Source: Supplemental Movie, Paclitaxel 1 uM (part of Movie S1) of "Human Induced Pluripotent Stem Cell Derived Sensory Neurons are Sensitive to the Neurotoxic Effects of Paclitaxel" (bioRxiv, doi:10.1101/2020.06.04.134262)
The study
The authors turn human induced pluripotent stem cells (line WTC11) into sensory neurons, culture them until mature (day 35 or later), expose them to chemotherapy drugs, mainly paclitaxel, and examine their neurites, calcium responses and mitochondria.

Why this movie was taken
It is one of a set of live recordings of mitochondria in neurites, with clips for vehicle, 0.1 µM and 1 µM paclitaxel. This is the 1 µM clip; the text gives the treatment time as 72 h before imaging. Cells were co-stained with MitoTracker Green FM, which marks mitochondria independently of membrane potential, and TMRM, whose signal depends on membrane potential. The clip is a single greyscale panel; the channel is not labelled, but is probably MitoTracker Green, the dye used to follow movement. Spinning disk confocal, 100X water objective, 37°C. Images every 3 s for 6 min (120 frames). No clock or scale bar is printed.

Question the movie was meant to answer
How do mitochondria behave along the neurites of neurons treated with 1 µM paclitaxel, for comparison with the other clips?

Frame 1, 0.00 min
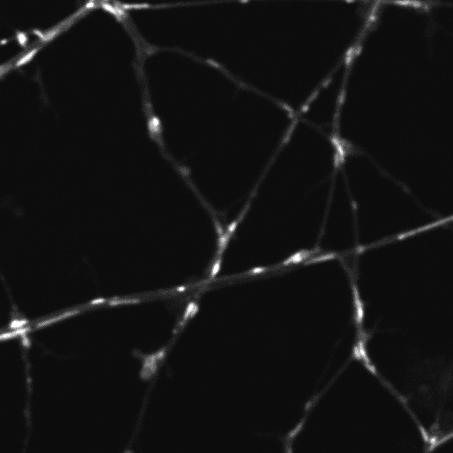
These are neurites of human stem cell-derived sensory neurons, and the mitochondria inside them carry the signal, probably through MitoTracker Green, which would report where mitochondria are rather than how well they are energised. Sensory axons run far from the cell body, so they depend on mitochondria delivered along microtubules: from other work, kinesin-1 carries them outward and dynein back, through Miro and TRAK adaptors, while many stay docked where ATP and calcium buffering are needed. Paclitaxel binds β-tubulin and stabilises microtubules, which could disturb these tracks without stopping the motors directly. The recording tests whether mitochondria still travel after 72 h in 1 µM drug.

At this point the neurites still form a connected network, so the drug has not destroyed these processes. Mitochondria lie unevenly along them: some are slender rods aligned with the thick bundle, others are short and compact, and several crowd into swellings and at branch or crossing points, with dim stretches between. Crowding at junctions is also common in healthy axons, and overlapping neurites add their signal there, so it is not by itself evidence of drug damage. The swelling with a side projection on the lower neurite may be a varicosity or a stalled branch. One frame cannot separate docked mitochondria from moving ones.

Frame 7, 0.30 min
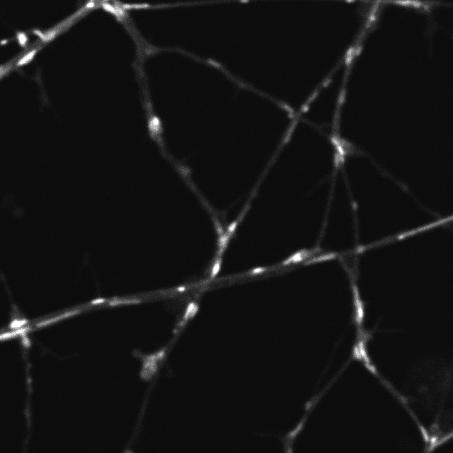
Almost every mitochondrion held its position over these 18 s, so transport along these neurites is sparse or paused for now. The rods in the thick bundle, the compact mitochondria between them, and the clusters at the branch points keep the same places and spacing, and none can be followed passing through the dim stretches. In other neurons, a moving mitochondrion typically covers a few tenths of a micrometre to about 1 µm per second, so a steady runner should have shifted by several micrometres, more than the length of many of these organelles.

The stillness suggests that they are docked, perhaps by anchors such as syntaphilin, or stalled on drug-stabilised microtubules. These cannot be told apart here, and most mitochondria in healthy mature axons are also stationary over such a short time. Shape is less fixed than position: one long, bright rod, probably a mitochondrion, on the neurite that meets the junction above the large swelling is already about 7% shorter and slightly plumper, while its centre stays put. The swelling with the side projection is unchanged, which fits a stable varicosity better than an actively growing branch.

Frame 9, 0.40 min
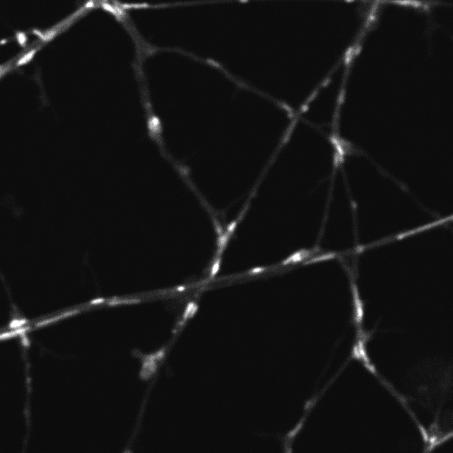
The mitochondria stayed parked for another 6 s, with no organelle leaving its place along a neurite. The compact ones in the thick bundle keep their spacing, and those on either side of the crossing neurite neither approach the bundle nor pass it. The whole network moves together very slightly, which is drift of the sample rather than transport.

Sampling every 3 s makes a quick run out and back unlikely for the brighter mitochondria, but a small or dim one could still escape notice in the crowded junctions. None visibly divides or joins another. The long rod on the neurite that meets the junction above the large swelling is nevertheless still shortening, now by about a tenth since the start, so at least part of the difference in length between these organelles is being made now, without fission or fusion. This short interval adds only modest support for stable docking or stalling. A pause of tens of seconds is also common for mobile mitochondria in other neurons.

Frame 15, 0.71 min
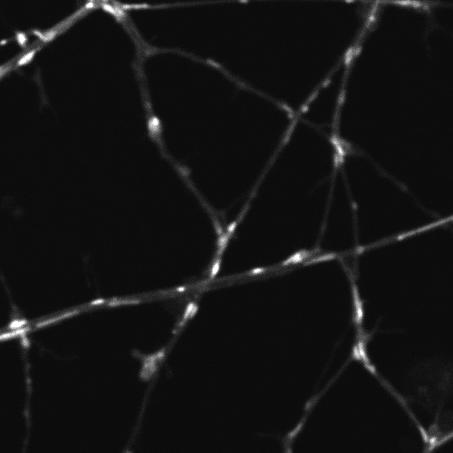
The mitochondria stayed in place for another 18 s, so they have now been parked for about 43 s in all. The compact organelles in the thick bundle, the rod beside the thin neurite's contact with it, and the pair on the neurite crossing it keep their order and spacing, and no mitochondrion enters the dim stretches between them. The stillness is shared by thick bundle and thin neurites alike, which argues against a blockage at one spot and fits widespread docking, or transport slowed throughout the network.

One mitochondrion is rounding up where it sits. The long rod on the neurite that meets the junction above the large swelling is now about 17% shorter and 16% wider than at the start, with its centre unmoved. A rod merely tilting out of the focal plane should shorten without widening, so a real shape change is more likely, for example water entry after a permeability change, local calcium entry, or loss of the pull that keeps a rod stretched along microtubules. The next signal-rich bulge along the same neurite also begins to look rounder, so the cause may act on that stretch. Other neurites keep their calibre and swellings. Nothing here shows whether paclitaxel is responsible.

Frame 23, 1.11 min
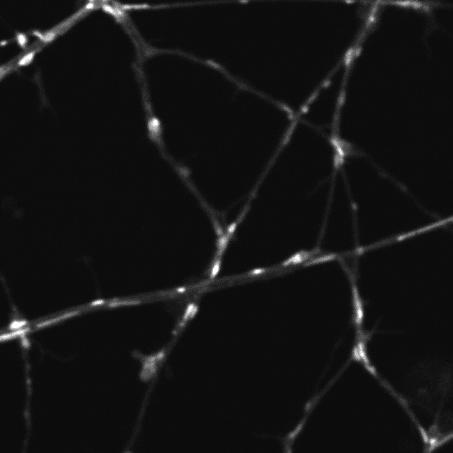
The mitochondria remained parked for another 24 s, which extends the pause to about 67 s. The compact organelles in the thick bundle, those on either side of the neurite crossing it, and the cluster at the fork above all keep their order and spacing. They also show no back-and-forth shuffling beyond the slight shared drift, so firm tethering or disengaged motors seems more likely than an active tug-of-war, although movements below the resolution would be missed. The long rod near the junction above the large swelling goes on rounding, its length now little more than twice its width.

The well-resolved mitochondria do not abruptly dim or brighten. That steadiness contrasts with the vehicle clip, where many stationary mitochondria lose and regain their signal within seconds and one visibly spills dye into its neurite. Such flicker is typical of a dye that follows membrane potential, such as TMRM in other neurons (PMC3587568), and light itself can provoke it (PMC4244163). Either the two clips show different dyes, or these treated mitochondria do not undergo the same voltage swings. The frames cannot say which, so an energy shortage limiting the motors is still not excluded.

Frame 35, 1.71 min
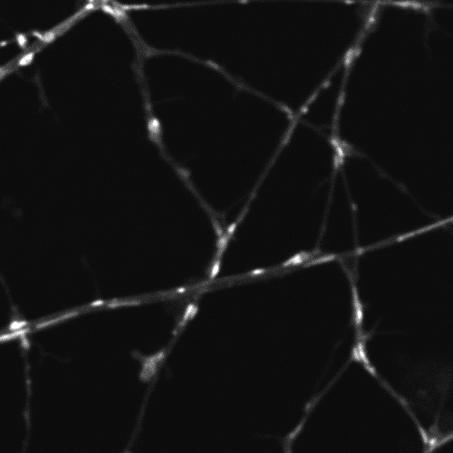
The mitochondria stayed parked for another 36 s, about 103 s in total, so a brief shared pause is becoming a less likely explanation than stable docking or long stalling. The compact organelles in the thick bundle, the rod beside the thin neurite's contact and the chain leading up to the fork hold their order and spacing, and none detaches, divides or fuses. The rounding rod near the junction above the large swelling is now about twice as long as wide, and the bulge next to it along that neurite has become nearly round.

The finest side processes are clearly less still. At about 1.5 min a straight hair appears beside the neurite just above its large swelling, at full length from one image to the next, and then pivots about its base. Growth at that speed is unlikely, so a filopodium already present probably swung into the focal plane. The forked filament near the left-hand crossing neurite changes as well: its outer arm shortens while a short inner arm shows beside it. Filopodia in other neurons move by actin assembly and need neither microtubules nor mitochondria inside, so the cell surface remains mobile while organelle transport is quiet, which argues against a general shutdown.

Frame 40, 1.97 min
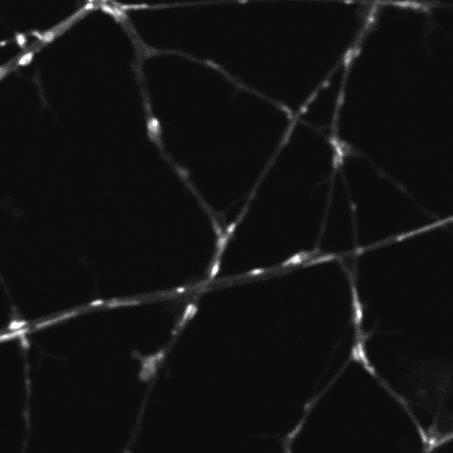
The mitochondria are still parked after about 118 s. The compact ones in the thick bundle, the rod at the thin neurite's contact and those around the fork keep their order and spacing over these 16 s, apart from the small shared drift. Long-lived docking or stalling remains the best reading, and nothing here separates normal anchoring from a paclitaxel effect. The rounding rod has become a little shorter and wider again.

The faint hair beside the neurite above its large swelling did not simply retract. It kept swinging about its base toward the swelling and dimmed as it went, until only a faint trace lay beside the swelling. A stiff process pivoting out of the focal plane fits this better than withdrawal by actin disassembly. The inner arm of the forked filament by the left-hand crossing neurite lengthens, which looks more like real extension.

Such hairs are probably too thin to hold mitochondria. Their visibility, like the dim outline of whole neurites, suggests some dye lies in membrane or cytoplasm, so only the brighter, discrete rods and spots should be read as mitochondria.

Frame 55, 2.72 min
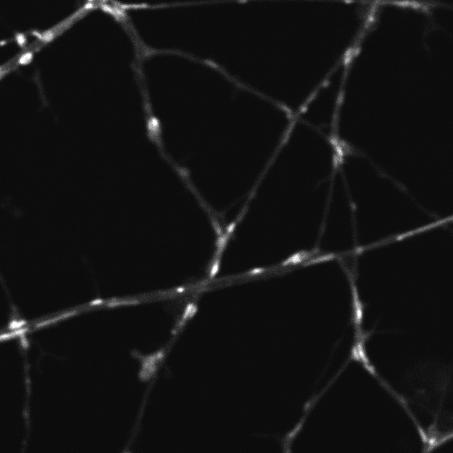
The mitochondria stayed parked for another 45 s, about 163 s in all. The compact ones in the thick bundle, the paired rods at the thin neurite's contact and those on the neurite crossing the bundle keep their order and spacing, which strengthens the case for docking or long stalling without showing which. The rounding rod continues to thicken as it shortens, to a compact body about 1.6 times as long as wide, still at its original site.

The inner arm of the forked filament beside the left-hand crossing neurite lengthens further and bends, while the outer arm and the rest of that area stay equally sharp. Selective lengthening of one arm is hard to blame on focus, so this is probably a filopodium extending by actin assembly, which paclitaxel does not target directly. A hair beneath the upper right junction, straight at the start of the recording, now ends in a hook. The thin strand spanning the two arms of the fork above the bundle does not change, and looks like a stable membrane bridge or fine neurite.

The fork itself neither advances nor opens. In other cultures, axons can zip together or separate when adhesion and tension are unequal, so its fixed apex suggests that these forces are balanced, or that the junction is a firmly held branch.

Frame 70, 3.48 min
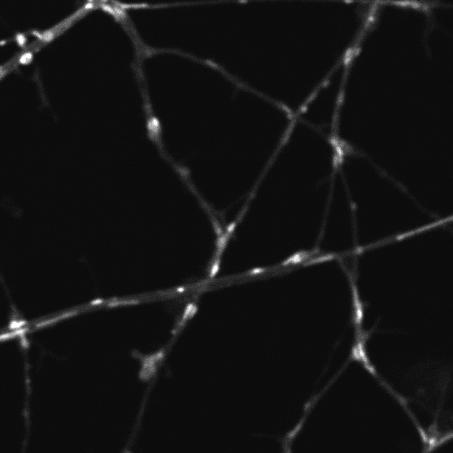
The mitochondria stayed parked for another 46 s, about 209 s in all, without a run, division or fusion that can be followed. The paired rods at the thin neurite's contact, the compact ones in the thick bundle and those flanking its crossing all keep their spacing, so the hold on them, whether docking or stalling, lasts minutes. The rounding rod is now less than one and a half times as long as wide, and its change is slowing.

A fine process hanging from the neurite at the upper right changed from a kinked shape to a straighter, longer-looking one. It is probably a flexible filopodium, reshaped by actin or swinging in the medium, but it also brightened along its length, so more of it coming into focus could explain the apparent lengthening. The hair beneath the upper right junction lost its hook and straightened without growing. The inner arm of the forked filament on the left keeps the length it reached.

The strand across the fork's arms stayed in place throughout, as expected of a stable membrane bridge or fine neurite. The fork's apex also held, consistent with balanced tension or a fixed branch.

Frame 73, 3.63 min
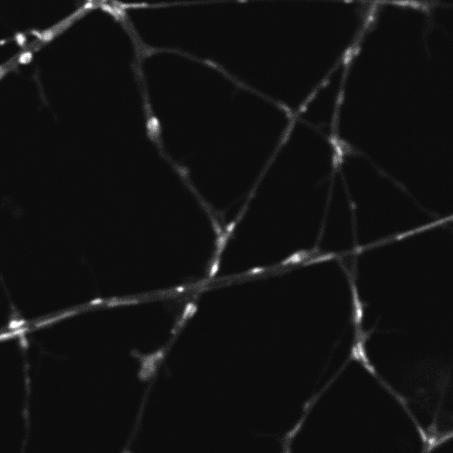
The mitochondria did not visibly move along the neurites over these 9 s, bringing the stationary period to about 218 s. The compact organelles in the thick bundle, the paired rods at the thin neurite's contact and those on either side of the crossing shift together by a trace and return no new spacing, so this is sample drift rather than motor-driven travel. Such a short interval adds little to the case for docking or long stalling, and still cannot assign it to paclitaxel.

The fine process hanging from the upper right neurite keeps its straighter shape, so that earlier change was more than momentary flicker, though whether it grew or came into focus remains open. The strand across the fork and the swelling with the side projection also hold their form, consistent with stable structures. The neurites show no new beading or breakage.

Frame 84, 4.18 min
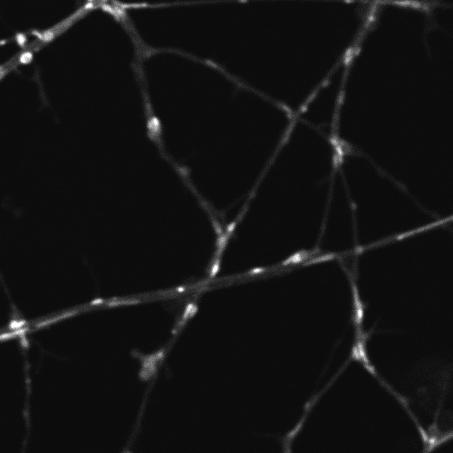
The mitochondria stayed parked for another 33 s, about 251 s in all. The compact organelles in the thick bundle, the paired rods at the thin neurite's contact and those at the fork keep their order and spacing, and the whole network shifts only by a trace together.

No mitochondrion can be followed arriving from neurites beyond the field either, so delivery and return traffic both look very low here, at least among organelles bright enough to track. Light damage during imaging can stall transport in other neurons, but these mitochondria were already still in the first 18 s, so accumulating exposure is an unlikely cause. The arrest, or normal docking, was in place before recording began, which is compatible with the 72 h treatment but does not prove a paclitaxel effect.

The straightened fine process, the strand across the fork and the swelling with the side projection also held their form.

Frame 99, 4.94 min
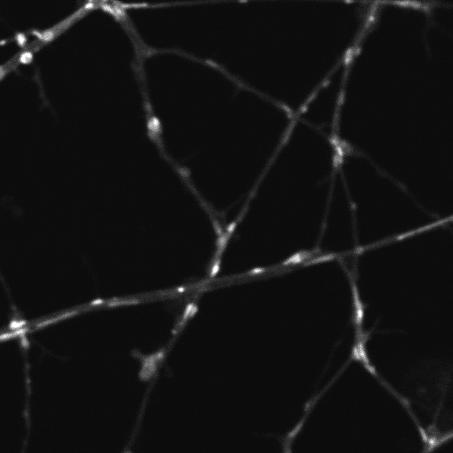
The mitochondria stayed parked for another 46 s, nearly five minutes in all, with no run, division or fusion that can be followed. Even the small, dim spot on the thin neurite descending from the upper right junction keeps its place. If it is a mitochondrion, the stillness is not limited to the large or crowded organelles, where docking might be expected most, although fainter ones could still escape notice.

The rods in the thick bundle keep nearly the same length over this interval and do not round up or fragment. The former rod near the junction above the large swelling, in contrast, is now almost a ball, with uneven, crescent-like staining, and has nearly stopped changing. Rounding in place fits a mitochondrion that has swollen or lost its stretch along microtubules. In paclitaxel-treated rodents, swollen and vacuolated neuronal mitochondria have been reported (PMC3180385), but one organelle here cannot show that the drug caused this.

The inner arm of the forked filament by the left-hand crossing neurite shortened to about half, after holding its length for more than a minute, while its outer arm remained. A filopodium withdrawing by actin disassembly explains this better than focus, which should affect both arms.

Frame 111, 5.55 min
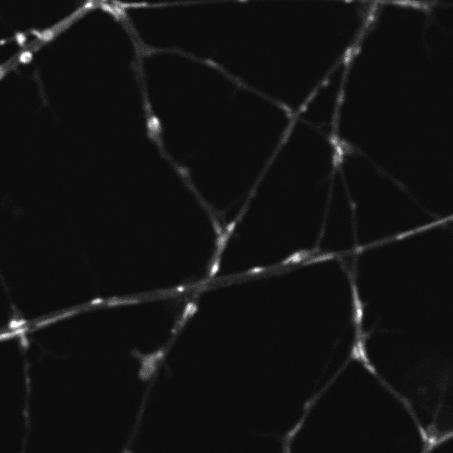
The mitochondria stayed parked for another 37 s, so the pause now spans about five and a half minutes, nearly the whole recording. The compact organelles in the thick bundle, the paired rods at the thin neurite's contact and those around the fork keep their order and spacing, and the small dim spot on the descending thin neurite has not moved either. The rounded mitochondrion near the junction above the large swelling keeps its nearly spherical shape, neither re-extending nor bursting.

In rat or mouse-type sensory neuron cultures of another study, about 28% of axonal mitochondria moved over 4 min and paclitaxel reduced this almost to none (PMC10251481). Finding no clear runner among the few dozen followed here agrees with that treated state. However, motility often falls as neurons mature, and the vehicle clip of this set shows hardly any travel either, so this stillness cannot be credited to the drug.

The fine hairs do not change together: the process at the upper right fades, while the one at the lower right branch point is at least as clear as before. Local tilt or swinging out of focus suits this better than bleaching or a coordinated retraction.

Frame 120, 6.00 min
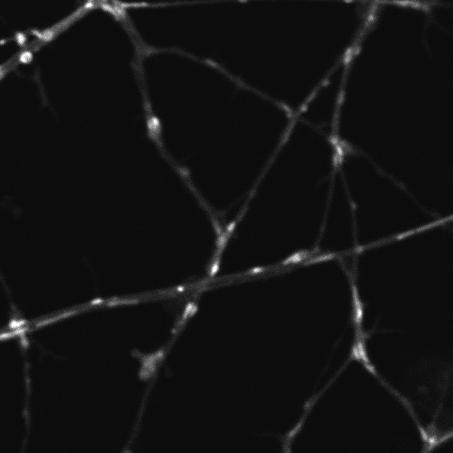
The mitochondria stayed parked through the last 27 s, so no clear run was seen in the full six minutes. The compact organelles in the thick bundle, the paired rods at the thin neurite's contact and those along the fork's stem end with the same order and spacing, and the small dim spot on the descending neurite is also still there. Along the fork's long arm, a runner only half as bright as that spot should have stood out. If a net shift of about 1 µm would have been noticed, these organelles averaged less than roughly 3 nm per second, over a hundred times slower than typical motor-driven runs.

The mitochondrion that rounded up ends as a ball, about half its starting length and half again as wide, at its original place. The fine hairs remain visible at the lower right branch point and beside the left-hand neurite, where the inner arm stays short.

The neurites thus kept their structure while traffic was nearly absent. The vehicle mitochondria also stay in place, so this clip does not show that paclitaxel stopped them. What differs is that the vehicle organelles flicker and these do not, which may reflect the dye shown or membrane potential. Matched channels, with TMRM identified, would decide.

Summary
Sensory neurons rely on kinesin and dynein to carry mitochondria along axonal microtubules, and on docking to hold them where ATP and calcium buffering are needed. After 72 h in 1 µM paclitaxel, which stabilises microtubules, these neurites remained continuous for 6 min, with varicosities but no new breaks. Their mitochondria, probably marked by MitoTracker Green, kept their order and spacing from 0.00 to 6.00 min in thick bundle and thin neurites alike, apart from slight shared drift. No clear run, division or fusion was seen.

Mitochondrial shape was not wholly fixed. On the neurite that meets the junction above the large swelling, a long, bright rod, probably a mitochondrion, shortened to about half its length and became half again as wide, going from nearly four times as long as wide to almost round. Most of this happened in the first two to three minutes, without leaving its place, and a neighbouring bulge rounded too. Fine filopodium-like processes were active: one swung past its base within about 25 s from 1.5 min, and an arm of a forked filament lengthened between about 1.1 and 3 min, then shortened to half between 4.18 and 4.94 min. The fork and its spanning strand persisted.

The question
Mitochondria in these treated neurites were almost entirely stationary, and at least one probably changed shape in place. The movie answers the descriptive question clearly for organelles bright enough to follow.

The comparison does not support a simple drug-induced arrest. In the vehicle and 0.1 µM clips the mitochondria also hold their places, with at most a faint possible runner or a dim wandering trace. In cultured sensory neurons of another study, about 28% of axonal mitochondria moved over 4 min and paclitaxel reduced this almost to none (PMC10251481), so the vehicle neurites here are themselves unusually quiet. Age of the culture, the neurites chosen or imaging light could explain that.

The clearest difference is signal stability. About a third of vehicle mitochondria abruptly dim or brighten while stationary, and the whole signal falls by more than half on the neurites. At 1 µM this is practically absent, and it is rare at 0.1 µM. Flicker is expected of TMRM rather than MitoTracker Green, so the clips may not show the same dye. Otherwise treated mitochondria may have lost the voltage swings, or the light doses differed. One field per condition cannot decide.

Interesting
1. One probable mitochondrion rounded up where it sat. Its widening argues against tilting out of plane, and a swelling of the organelle or a lost stretch along microtubules fits. Paclitaxel is reported to open the permeability transition pore and swell mitochondria (PMC5634687), but light or local calcium entry could do the same. I am sure of the shape change, not of its cause, and a local swelling of the neurite filled with dye is not excluded. A few other bright rods look slightly shorter, but fading could contribute. Calcium imaging with TMRM, cyclosporin A and lower light doses would test these.

2. Vehicle mitochondria flicker and treated ones do not. If the dye is the same, the treated organelles may be less energised or less prone to light-triggered pore opening (in myotubes, illumination of TMRM provokes such flicker, PMC4244163). This is speculative. Recording both dyes under identical light in all three conditions, with an uncoupler at the end, would separate dye from physiology.

3. Mitochondria stayed still at both crowded junctions and isolated sites, suggesting widespread anchoring or low motor engagement. In similar human neurons, 48 h of 100 nM paclitaxel lowered KIF5A (PMC12921266), so motor loss is one possibility under the drug, but not in vehicle. Syntaphilin knockdown should release anchored mitochondria, whereas tracking lysosomes would show whether all microtubule cargo is affected.

4. Fine processes extended, withdrew and swung while transport was quiet, so actin-based activity probably persists when microtubule traffic is low. The selective change of one arm of a fork makes extension and withdrawal fairly secure there; the swinging hair may be passive. A live actin label with an Arp2/3 or formin inhibitor would distinguish these.

